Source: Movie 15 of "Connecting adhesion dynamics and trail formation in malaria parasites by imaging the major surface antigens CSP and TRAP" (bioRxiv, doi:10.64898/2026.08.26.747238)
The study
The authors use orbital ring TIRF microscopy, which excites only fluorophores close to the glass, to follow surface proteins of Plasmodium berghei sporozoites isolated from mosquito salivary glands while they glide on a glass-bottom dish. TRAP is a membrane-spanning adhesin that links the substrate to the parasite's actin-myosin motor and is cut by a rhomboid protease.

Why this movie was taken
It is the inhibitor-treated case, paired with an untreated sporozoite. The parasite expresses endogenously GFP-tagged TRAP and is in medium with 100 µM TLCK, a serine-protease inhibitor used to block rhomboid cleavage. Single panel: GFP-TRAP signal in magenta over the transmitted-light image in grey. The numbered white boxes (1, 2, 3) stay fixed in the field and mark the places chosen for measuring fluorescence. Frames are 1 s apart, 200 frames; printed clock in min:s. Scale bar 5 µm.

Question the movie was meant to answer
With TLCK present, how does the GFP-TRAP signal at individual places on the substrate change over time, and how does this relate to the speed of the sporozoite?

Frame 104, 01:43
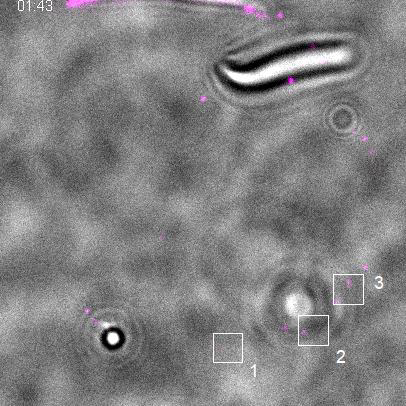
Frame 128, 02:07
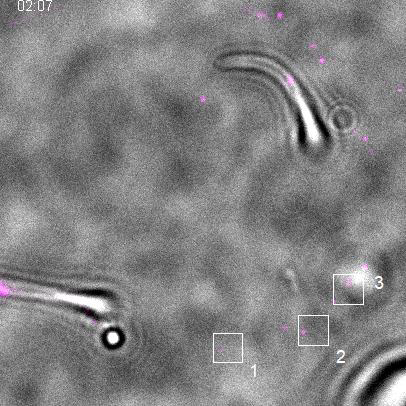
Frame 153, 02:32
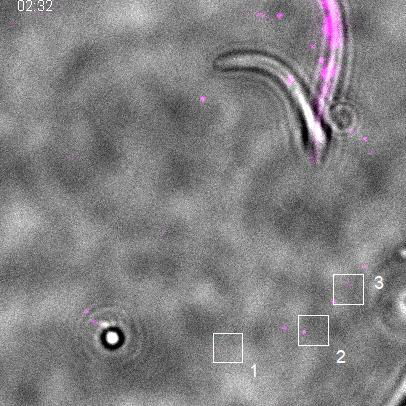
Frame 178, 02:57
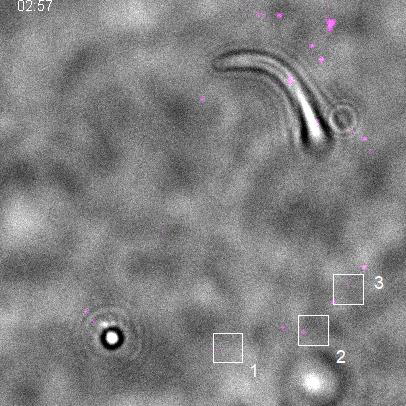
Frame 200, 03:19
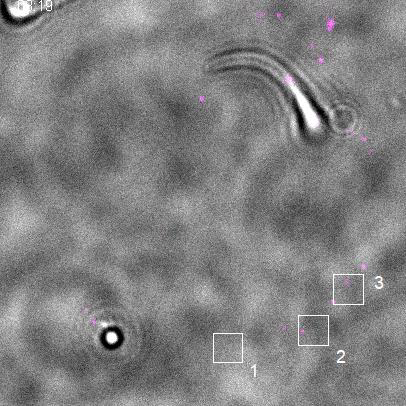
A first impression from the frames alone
One TRAP adhesion stays fixed for about 27 s while the whole body slides past it, then is abandoned as a patch near 1 µm with a thread toward the departing tail. Seen: TRAP appears at the tip at 02:21, stays at one place on the glass as the tip moves on, other TRAP patches travel past it, the tail slows as it approaches (about 02:37-02:44), and after the fast departure by 02:49 the patch remains to 03:19. A faint thread runs from it toward the tail for several seconds. Most other TRAP patches travel with the cell. Known from other work: rhomboid cleavage normally frees TRAP. Inference: this may be an adhesion followed from birth at the tip, along the body, to abandonment at the rear, with failure by drawing out membrane when cleavage is slowed. It is a single event, formed where the cell was climbing over another cell, which may have made it unusual.

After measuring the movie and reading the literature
A fixed TRAP adhesion left behind as trail
A gliding malaria parasite under a protease inhibitor lays down one sticky TRAP patch near its tip, slides its body over it in about 27 seconds and leaves it on the glass with a thin thread, and an untreated parasite does the same, as the source paper describes.

Two things are not shown. No test here links this adhesion's fate to blocked cleavage, and the untreated comparison speaks against such a link. And it is one event in one TLCK recording, with no membrane marker.

A sporozoite glides by secreting TRAP at its tip, gripping the glass and sliding over the grip until the rear lets go. The reader proposed that one grip was followed from birth to abandonment. Most of that course is there. Movie 13 is the same recording with a GFP-only panel and a larger field above, so the kymograph was made there.

Signal appears at frame 142, but the tip is then almost still for eight seconds, and stored TRAP hides any new adhesion. From frame 151 the front goes from 1.9 to over 9 µm past the site while a peak stays there, seen in 13 of 18 frames. In the other five a bright patch carried by the cell passes over. The tail clears at frames 168-169, 26-27 s after first signal. Signal drops by about 62%, and a patch of 0.8 x 0.5 µm stays to the end, fading 20% while other spots do not. The tail was slow when still about 4 µm from the patch and fast on reaching it, which does not fit a tug by this patch. The cell's rear dot also merged with the patch.

The thread looks like a coding artefact in Movie 15 but is real in the GFP panel: 31-47 on the line against 1-3 beside it. It weakens after the tail leaves and keeps beads.

The inhibitor is not needed. In the untreated recording three scored sites all peak, hold, drop by 61-68% and stay as trail. Fixed position passes at two; the third is no better than chance. A thread or beads remain at both sites measured. Two more boxes could not be scored.

The paper states this course in its text and shows it in Fig. 4C,D, Fig. 5F,G and Fig. S6, with no significant difference in loss under TLCK (Fig. 5H). Tubes and pearling are in Figs 2, 3 and S3. Fig. 6B ends before this event. RICM turnover, posterior sticking of cleavage mutants and rear force drops were known.

So the life course is supported for this event; the cause by slowed cleavage is not. It is the paper's own result seen once more.

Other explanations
1. The patch travels with the cell and is dropped only at the end. Evidence against: fixed peak in frames 151-154 and 160-168 with the front moving over 7 µm. The gap at 155-159 leaves a small chance that the earlier and later peaks are different patches. Probability 0.06.
2. Adhesion born some seconds after frame 142 under the parked tip. Not excluded; changes birth time only. Probability 0.35 as a refinement of the best explanation.
3. The patch left includes the cell's rear dot, which merges at frame 168. A peak existed there before the merge, but a part cannot be excluded. Probability 0.3 for a partial contribution.
4. Thread is a compression artefact. True of its look in Movie 15, false for the thread itself. Probability 0.02.
5. Detachment failure specific to TLCK. Against: untreated losses of 61-68% (3 of 3), threads or beads in 2 of 2, three of the last untreated deposits longer (0.93-1.18 µm), no significant difference in Fig. 5H. For: this patch is brighter on its own display, but display scales differ. Probability 0.07.
6. Climbing over the other cell made it unusual. One event, no test possible.

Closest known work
Nearest: source preprint 10.64898/2026.08.26.747238 (opened). Same course, same reagent, same recording; differs only in not pointing to this event. Left as new: one more example, nothing in kind.
PMC12583564 (opened, passages): RICM adhesion sites form at the front, go to the posterior and disassemble, citing Münter 2009; no live TRAP fluorescence, no thread.
PMC3406075 (opened, passages): TLCK blocks TRAP cleavage, and cleavage-site mutants stick at the posterior end; no live adhesion patch.
PMC12884444 (opened, passages): traction largest at the rear, falls in peak force precede speed peaks; no adhesin imaging.
PMC2858701 (not opened, search result only): ROM4 and adhesin shedding in Toxoplasma.

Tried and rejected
Kymograph in the Movie 15 overlay: path is cut 1.6 µm beyond the site and colour is blocky and saturated; redone in Movie 13. Movies 13 and 14 as independent repeats: rejected as duplicates. Control boxes B and C: rejected as overlapping and crossed by moving patches. Local-maximum test as proof of fixed position: weak, off-site hits 24-55%. Automatic rear-edge trace: failed at static spots, so rear-dot peaks were used. Control sizes from frames 128-135: dropped, since the cell was still near; frames 140-150 used. Brightness across movies: not comparable. Counts of fixed against travelling patches in each treatment: not done.

